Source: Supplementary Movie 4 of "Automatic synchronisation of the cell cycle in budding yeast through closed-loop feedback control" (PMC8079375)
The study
The authors grow engineered budding yeast (S. cerevisiae) in a microfluidic chamber that holds a monolayer. A computer estimates each cell's cycle phase from microscope images and chooses the medium, to test control of cell-cycle timing across a population.

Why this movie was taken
It tests closed-loop "stop&go" control in the non-cycling strain (cln1-3 deleted, CLN2 under a methionine-repressible promoter), which needs methionine-free medium (-MET) to start a cycle. After overnight growth in -MET and 30 min calibration, the controller runs for 500 min, giving -MET pulses when the estimated G1 fraction exceeds 50%; it is then switched off and cells stay in methionine-rich medium (+MET). Nominal conditions are glucose, 30 °C. Top left: phase contrast. Top right: YFP from the CLN2 promoter, expected to peak in late G1, shown in cyan. Plots: mean fluorescence (green), budding index (B.I., blue; percentage of cells in S-G2-M, estimated from YFP), medium input (orange). Images every 2 min, 40x; time axis 0-1000 min; no scale bar.

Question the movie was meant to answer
How do cell number, reporter fluorescence and budding index behave while the controller is on, and after it is switched off?

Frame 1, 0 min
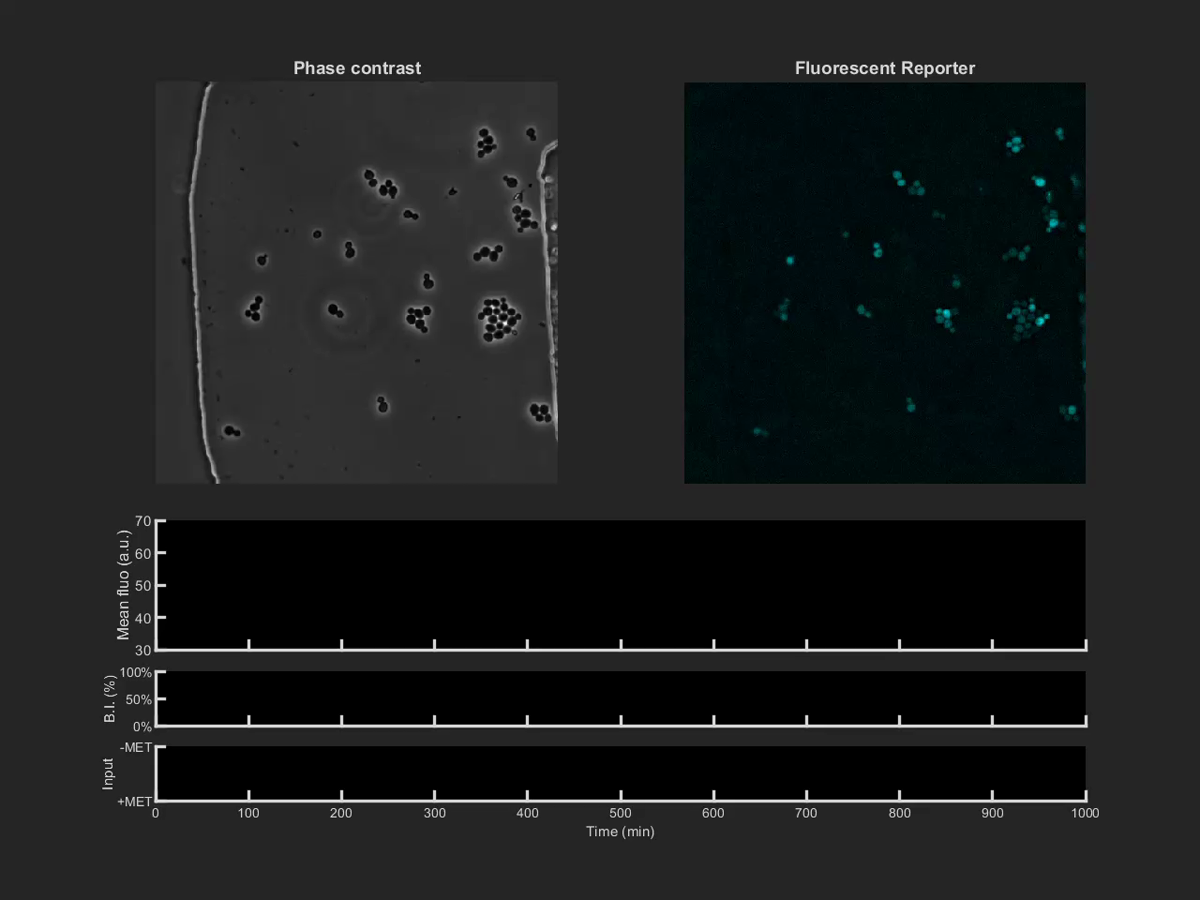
These budding yeast have lost the G1 cyclins Cln1, Cln2 and Cln3, and their only replacement is a CLN2 copy that methionine shuts off. In normal yeast, G1 cyclins bound to the kinase Cdk1 inactivate the repressor Whi5, which frees the transcription factor SBF to commit the cell to budding and DNA replication. Here the medium makes that decision: without methionine, cells make Cln2 and pass Start; with it, cells should finish any cycle under way and then wait in G1, probably still growing in size. The YFP reporter, driven by the native CLN2 promoter, reads SBF activity around late G1. The experiment asks whether timed methionine-free pulses can bring many separate cell clocks into step, and what happens once pulses stop.

For now the population looks unsynchronised, as expected after overnight cycling in -MET. Single cells, budded pairs and small clusters, the largest about twenty cells, sit sparsely in the chamber with ample room to divide. Neighbours within a cluster differ sharply in YFP, a few bright among dim ones, so even close relatives probably occupy different phases, although stable differences in expression could contribute. The traces are still empty, so this frame gives no budding index or input.

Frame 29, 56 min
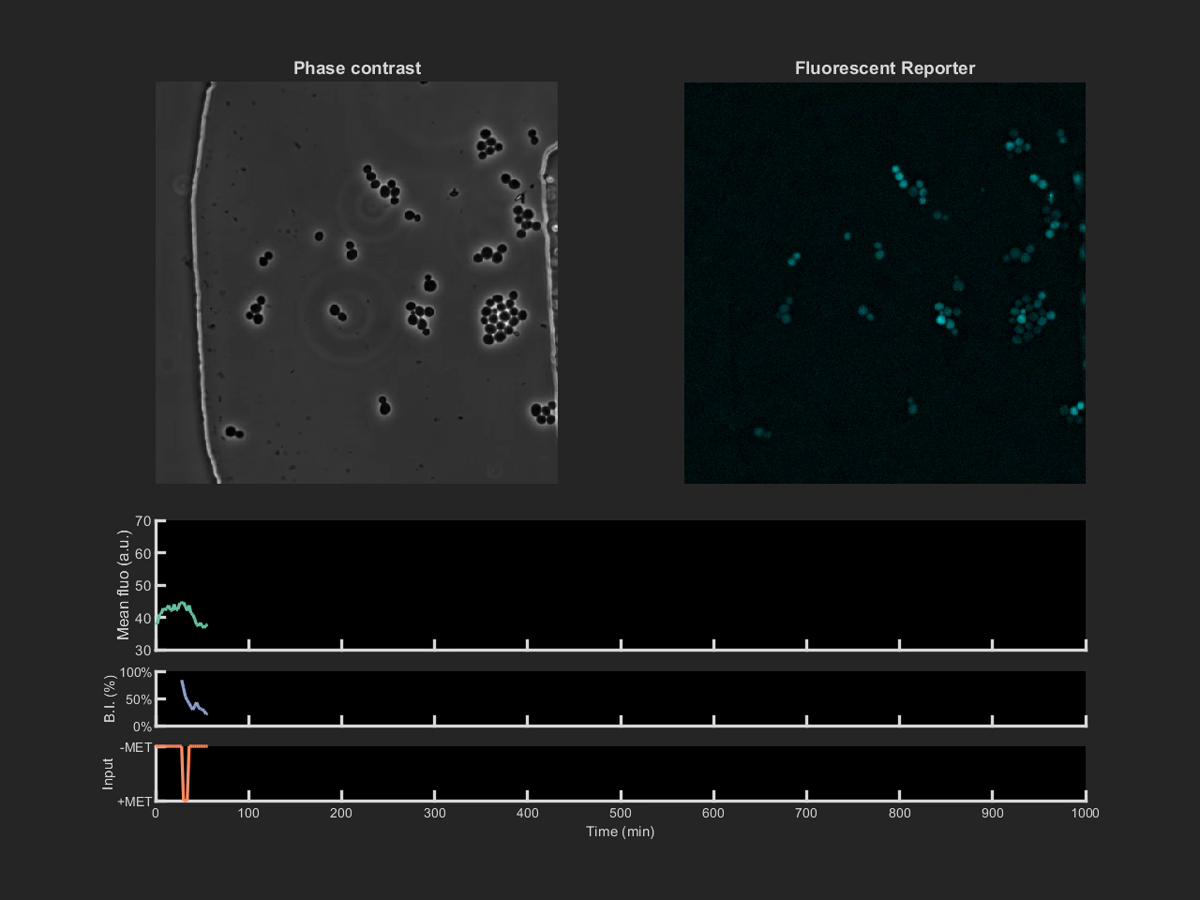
The population is growing and advancing buds begun earlier, while methionine-free medium is again permitting new Starts. The single cell with a tiny bud near the far wall is now a nearly equal pair, and several clusters have enlarged or gained small cells.

Control began at about 30 min. Methionine lasted only about 6 min before the estimated G1 fraction passed 50% and the controller restored -MET, too brief to say the cells were arrested. The budding index fell from about 85% to 35% within 10 min, faster than so many cells could plausibly divide, so part of the drop is probably the YFP-based estimator settling. It then slipped to about 22%.

Mean YFP rose from 38 to 44, then fell to about 37, so fewer cells seem to be making fresh reporter; YFP loss and dilution by growth probably do the rest. No synchronous rise in YFP has followed the return to -MET, and brightness still varies between neighbours.

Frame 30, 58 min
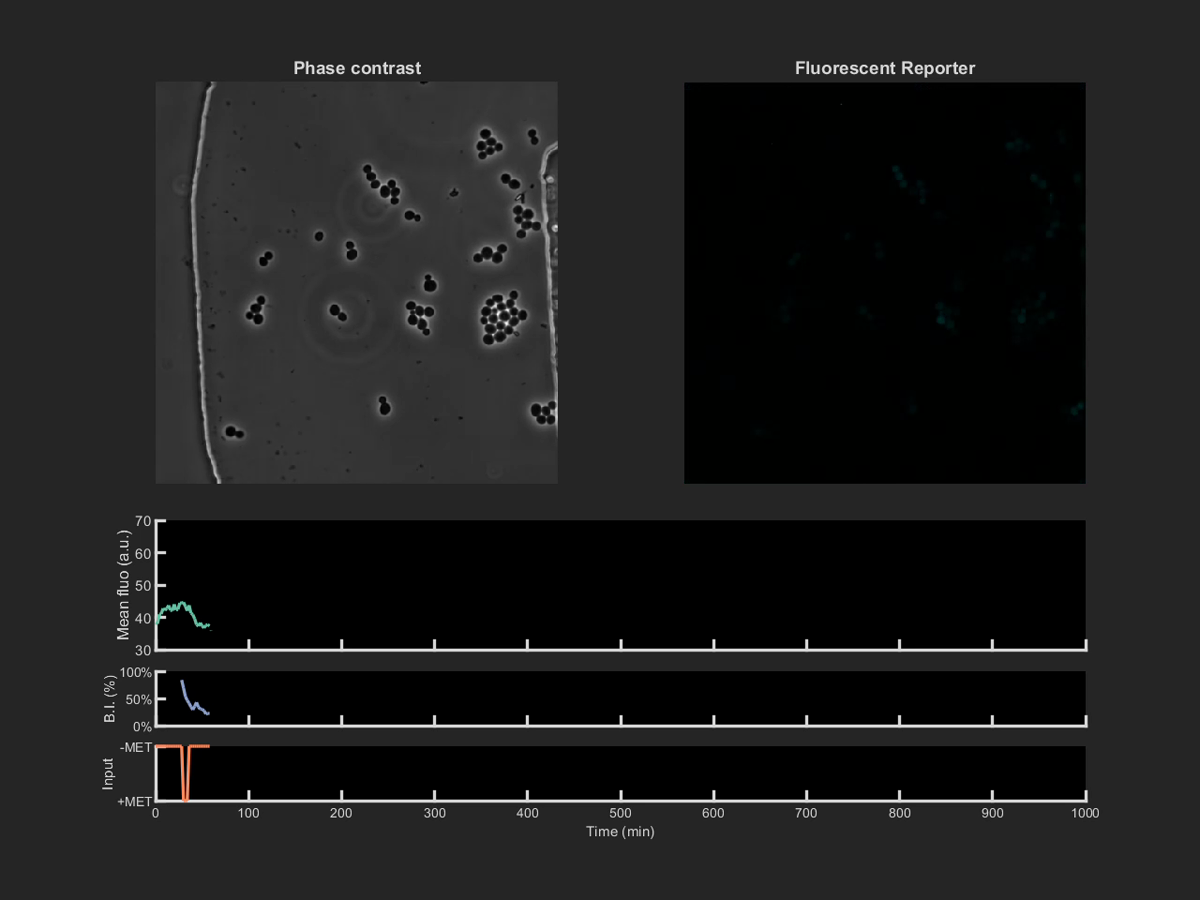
The cells have not visibly changed state in these 2 min, a small fraction of a division cycle. They remain in -MET, free to make Cln2 and pass Start, but the same pairs and clusters persist with no clear new bud or separation.

The near-disappearance of YFP is not the CLN2 promoter shutting off. Every cell dims at once, along with the cell-free background, while the brighter cells remain the brightest and the measured mean stays near 37-38. Promoter shutoff would only stop new synthesis, leaving existing YFP to decline through degradation and dilution, so the drop is best read as a display or exposure change.

The steadier mean suggests that reporter production and loss are roughly balanced for now, and the budding index holds near 22-23%. About 22 min after methionine was removed, no shared wave of SBF activity is evident; Cln2 build-up and YFP maturation probably add delay.

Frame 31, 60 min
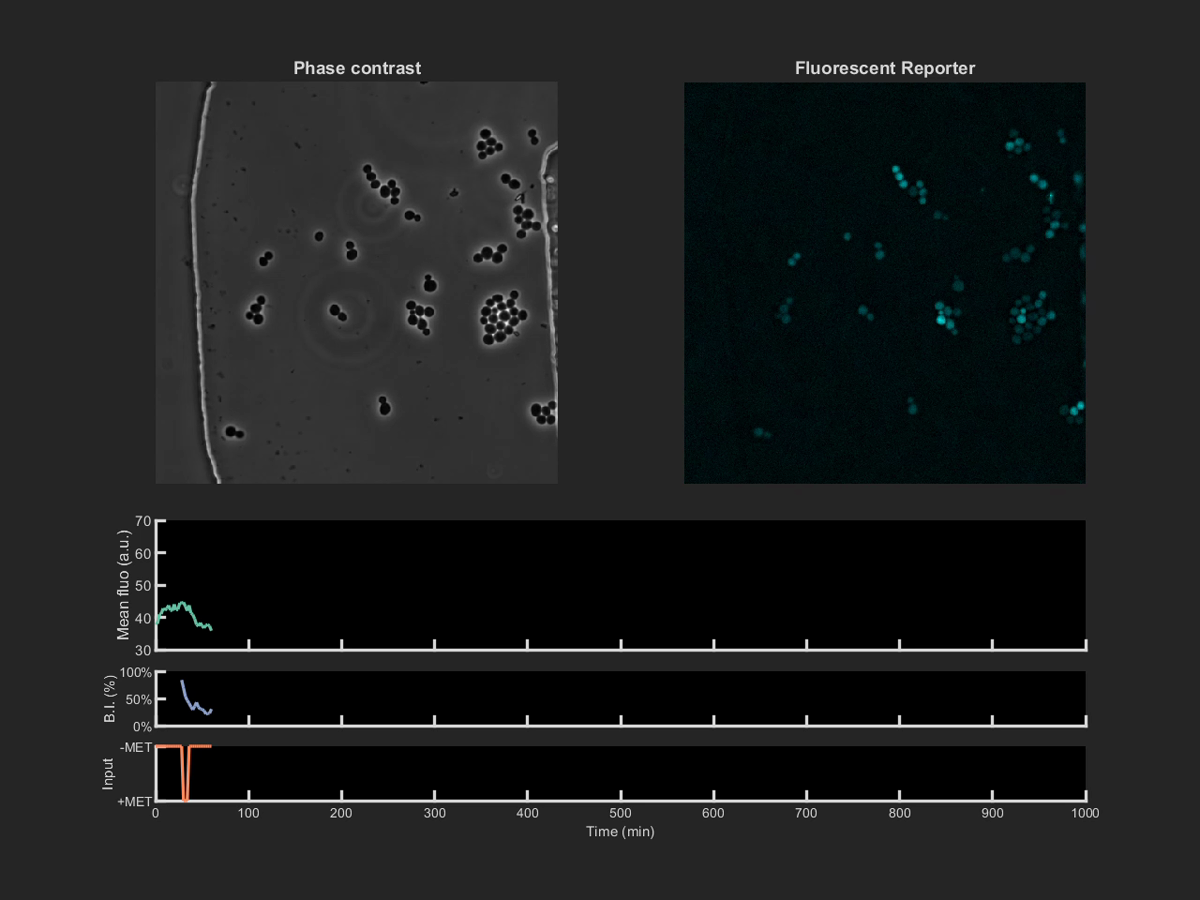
The cells stay in the same state over these 2 min, still in -MET and free to make Cln2, with the same budded pairs and clusters and no clear new bud or separation. YFP is visible again in every cell and in the empty background at once, with the same cells brightest. New transcription and YFP maturation could not do that in 2 min, which supports reading the earlier dimming as a display or exposure change.

The measured mean instead slips to about 36, its lowest so far, so YFP loss and dilution still slightly outweigh new synthesis. A few bright cells sit among dim relatives, most clearly in the mid-sized and largest clusters, so SBF activity remains uncoordinated.

The budding index turns up from about 22% to 30%. That could be the first cells passing Start since -MET returned, but one estimate drawn from YFP, without visible new buds, is too little to call it.

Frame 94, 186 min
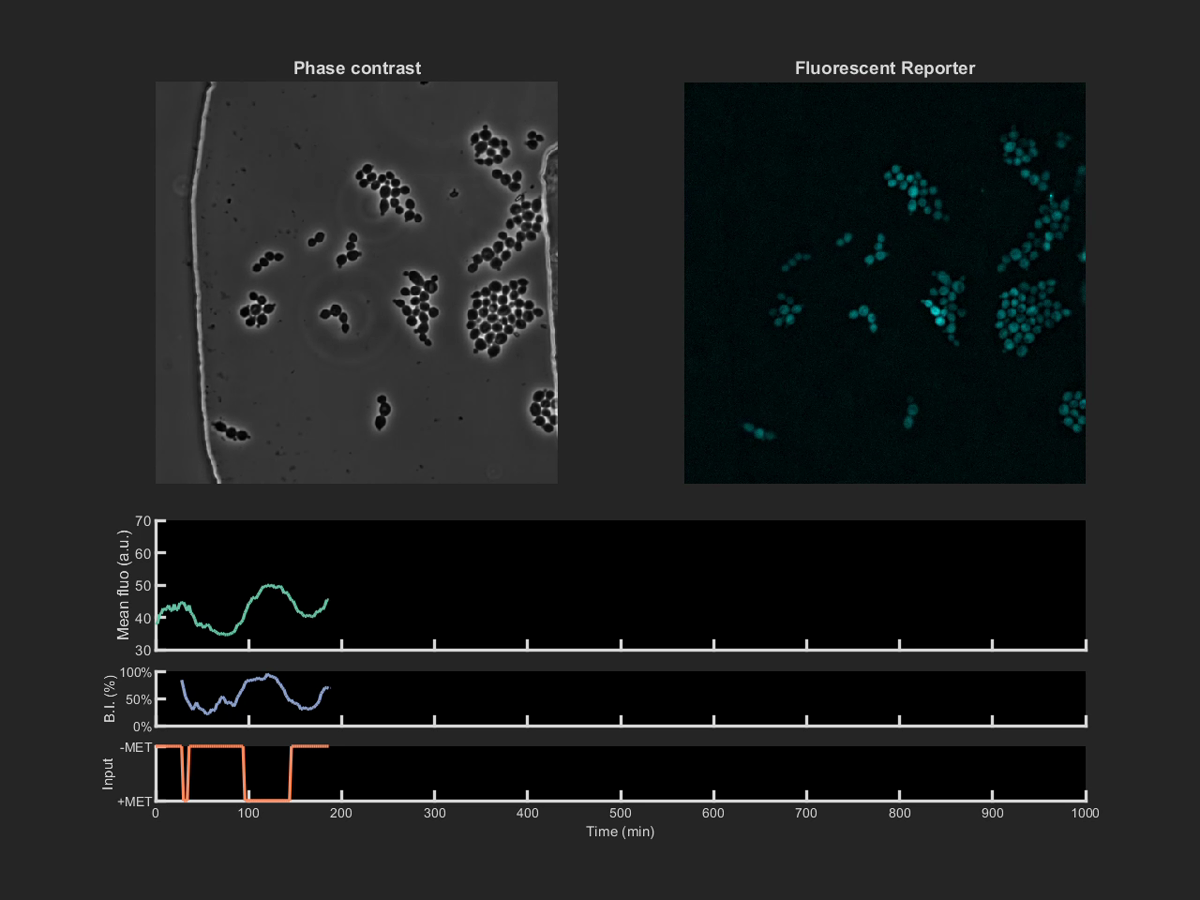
The population has completed one largely shared round of division and is starting a second. In -MET, mean YFP bottomed near 35 at about 75-80 min, then climbed to 50 by 120 min as small buds appeared on separate pairs; Cln2 probably inactivated Whi5 and freed SBF in many cells together. The index had wavered, so its upturn at 60 min was not yet a sustained wave, but it then reached about 95%.

The controller restored methionine at about 96 min, yet those buds kept growing to near full size. This fits Cln2 being needed to pass Start but not to finish the cycle. YFP fell to about 40, the index to about 32%, and the largest cluster roughly doubled.

Methionine was removed again at about 145 min, once enough cells read as G1. By now YFP is 46, the index is 70%, and tiny buds stud the edges of most clusters. The index derives from YFP, so these buds are the independent evidence of synchrony. Neighbours match better in YFP, though a few cells in the mid-sized cluster stay brightest, favouring some stable expression differences.

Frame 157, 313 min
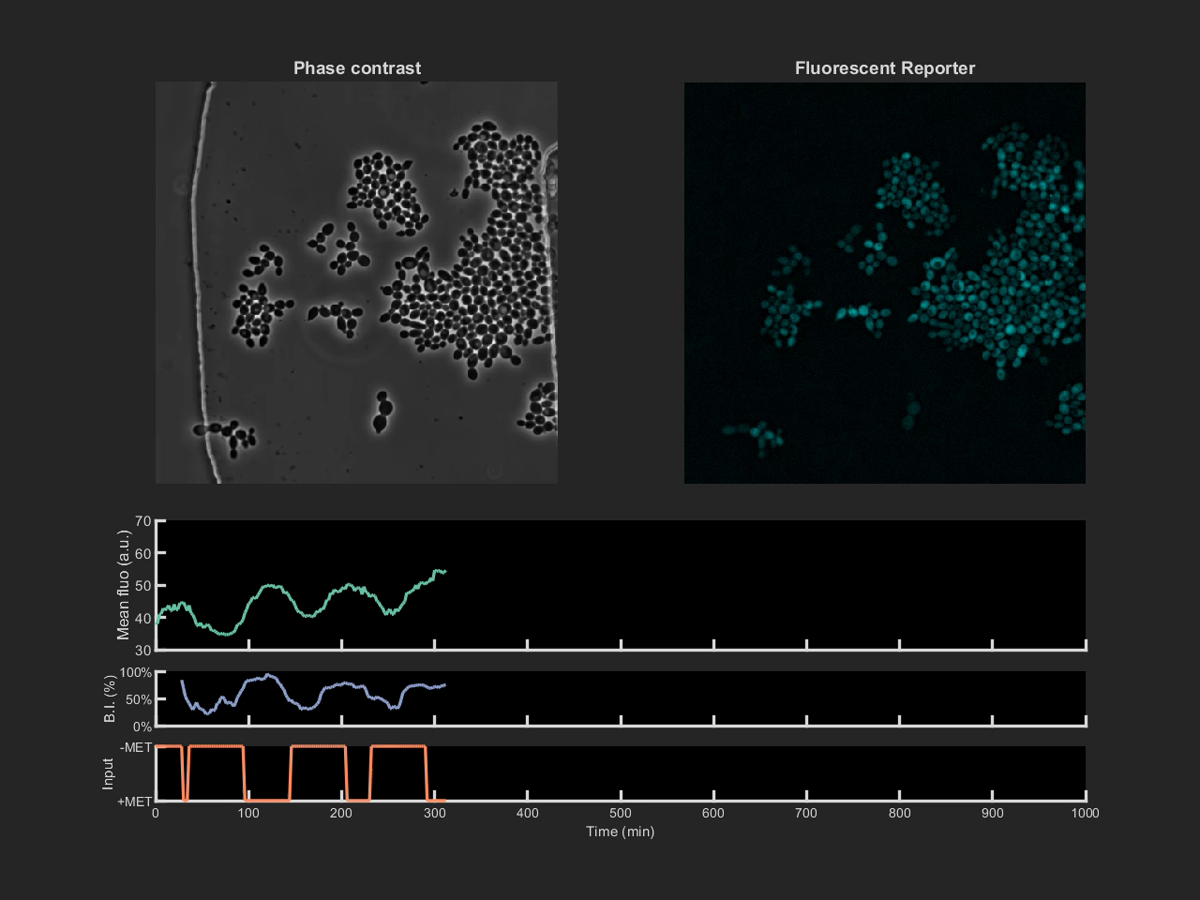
The population has finished its second shared division and is partway through a third. Methionine returned at about 205 min, mean YFP fell from 50 to 41, and clusters gained many cells, the larger ones near the wall merging. The next methionine-free pulse, about 232-292 min, brought buds to the cluster edges and lifted YFP to 54. YFP kept rising after methionine returned: Cln2 supply was cut, but committed cells had probably already activated SBF, and the YFP was still maturing. The reporter's native promoter is not itself repressed by methionine.

Many cells and buds become elongated or pointed during this interval. Cln1 and Cln2 activate the Cdk1 that drives polarised bud growth (PMC2797597), so strong Cln2 production in each pulse probably keeps growth at the bud tip for longer.

YFP peaks at about 120, 207 and 305 min suggest roughly 90-min rounds, but the index now plateaus near 75%, below its first 95%, so a fraction probably misses each wave. One small, dim group away from the others, which budded with the first wave at about 100 min, has since only enlarged and kept a small pointed tip, so its cells have probably stalled at or just after Start.

The bright cells in the mid-sized cluster have faded while others brightened, which weakens my earlier case for stable expression differences and favours phase differences.

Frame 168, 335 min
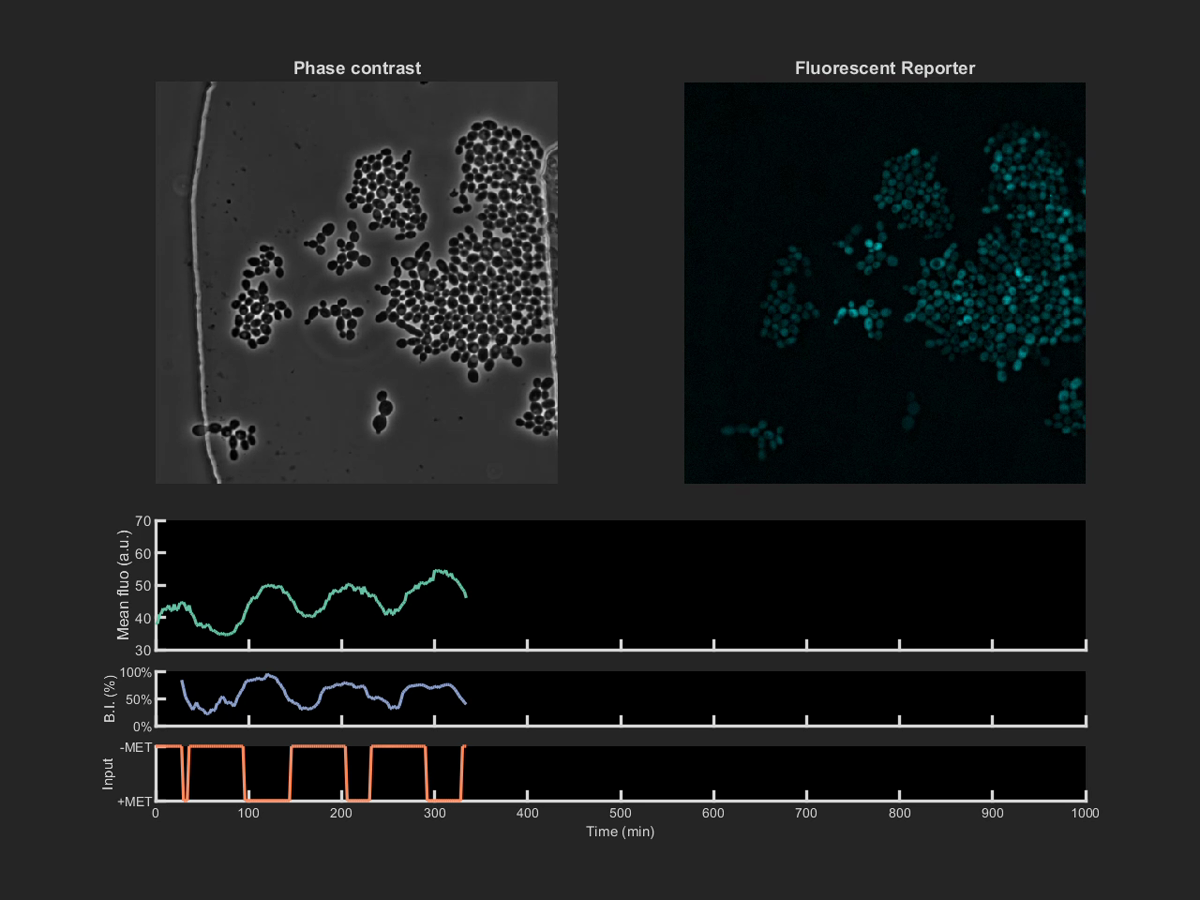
The third wave of cells is winding down: most have probably switched SBF off and are finishing the cycle, and the medium is again permitting Start. With methionine present, buds kept enlarging and filled gaps in the larger clusters. Mean YFP held near 54 until about 313 min, then fell to 46, fastest after about 325 min. In other yeast work, mitotic cyclins bound to Cdk1 shut SBF down after Start, so new reporter synthesis probably stops while growth dilutes the YFP and degradation may remove some.

The budding index dropped from about 77% to 42%, and as it crossed 50% at about 329 min the controller restored -MET. That index follows YFP, and phase contrast does not resolve each separation, so not every counted G1 cell need have divided. YFP is still falling about 6 min later, fitting the earlier lag.

A few cells in the small central groups and the largest cluster brightened while most dimmed, probably late starters, which again shows imperfect synchrony. The isolated dim group has barely changed.

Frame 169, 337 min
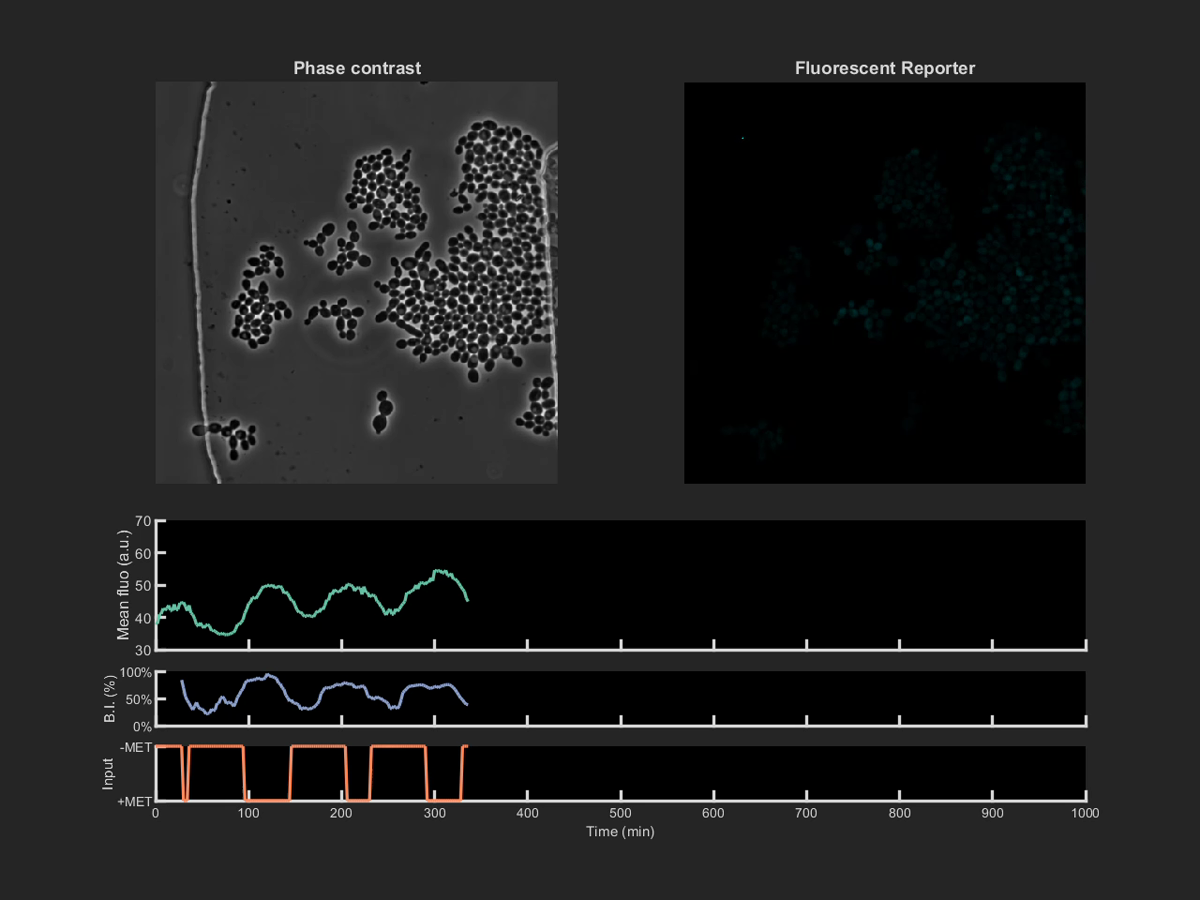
The cells are still winding down their third wave, and 2 min is too short for a visible change of state. About 8 min into -MET they can make Cln2 again, but the same clusters persist with no clear new buds, and the budding index stays near 40%.

The abrupt loss of YFP is not promoter shutoff: all cells dim together in the same rank order, and a lone bright speck in cell-free space has probably rescaled the display.

The measured mean slips only from about 46 to 45. Since its plateau near 54 ended at about 313 min, it has lost roughly a sixth in some 24 min. If cell mass doubles about once per 90-min round, growth alone would dilute YFP by about 17% in that time, so an almost complete stop in new synthesis plus dilution could account for the fall. The steepest stretch, after about 330 min, runs somewhat faster than dilution, so some degradation or bleaching may add to it. Cln2 made since methionine was removed has not yet reversed this, consistent with the lag in earlier rounds.

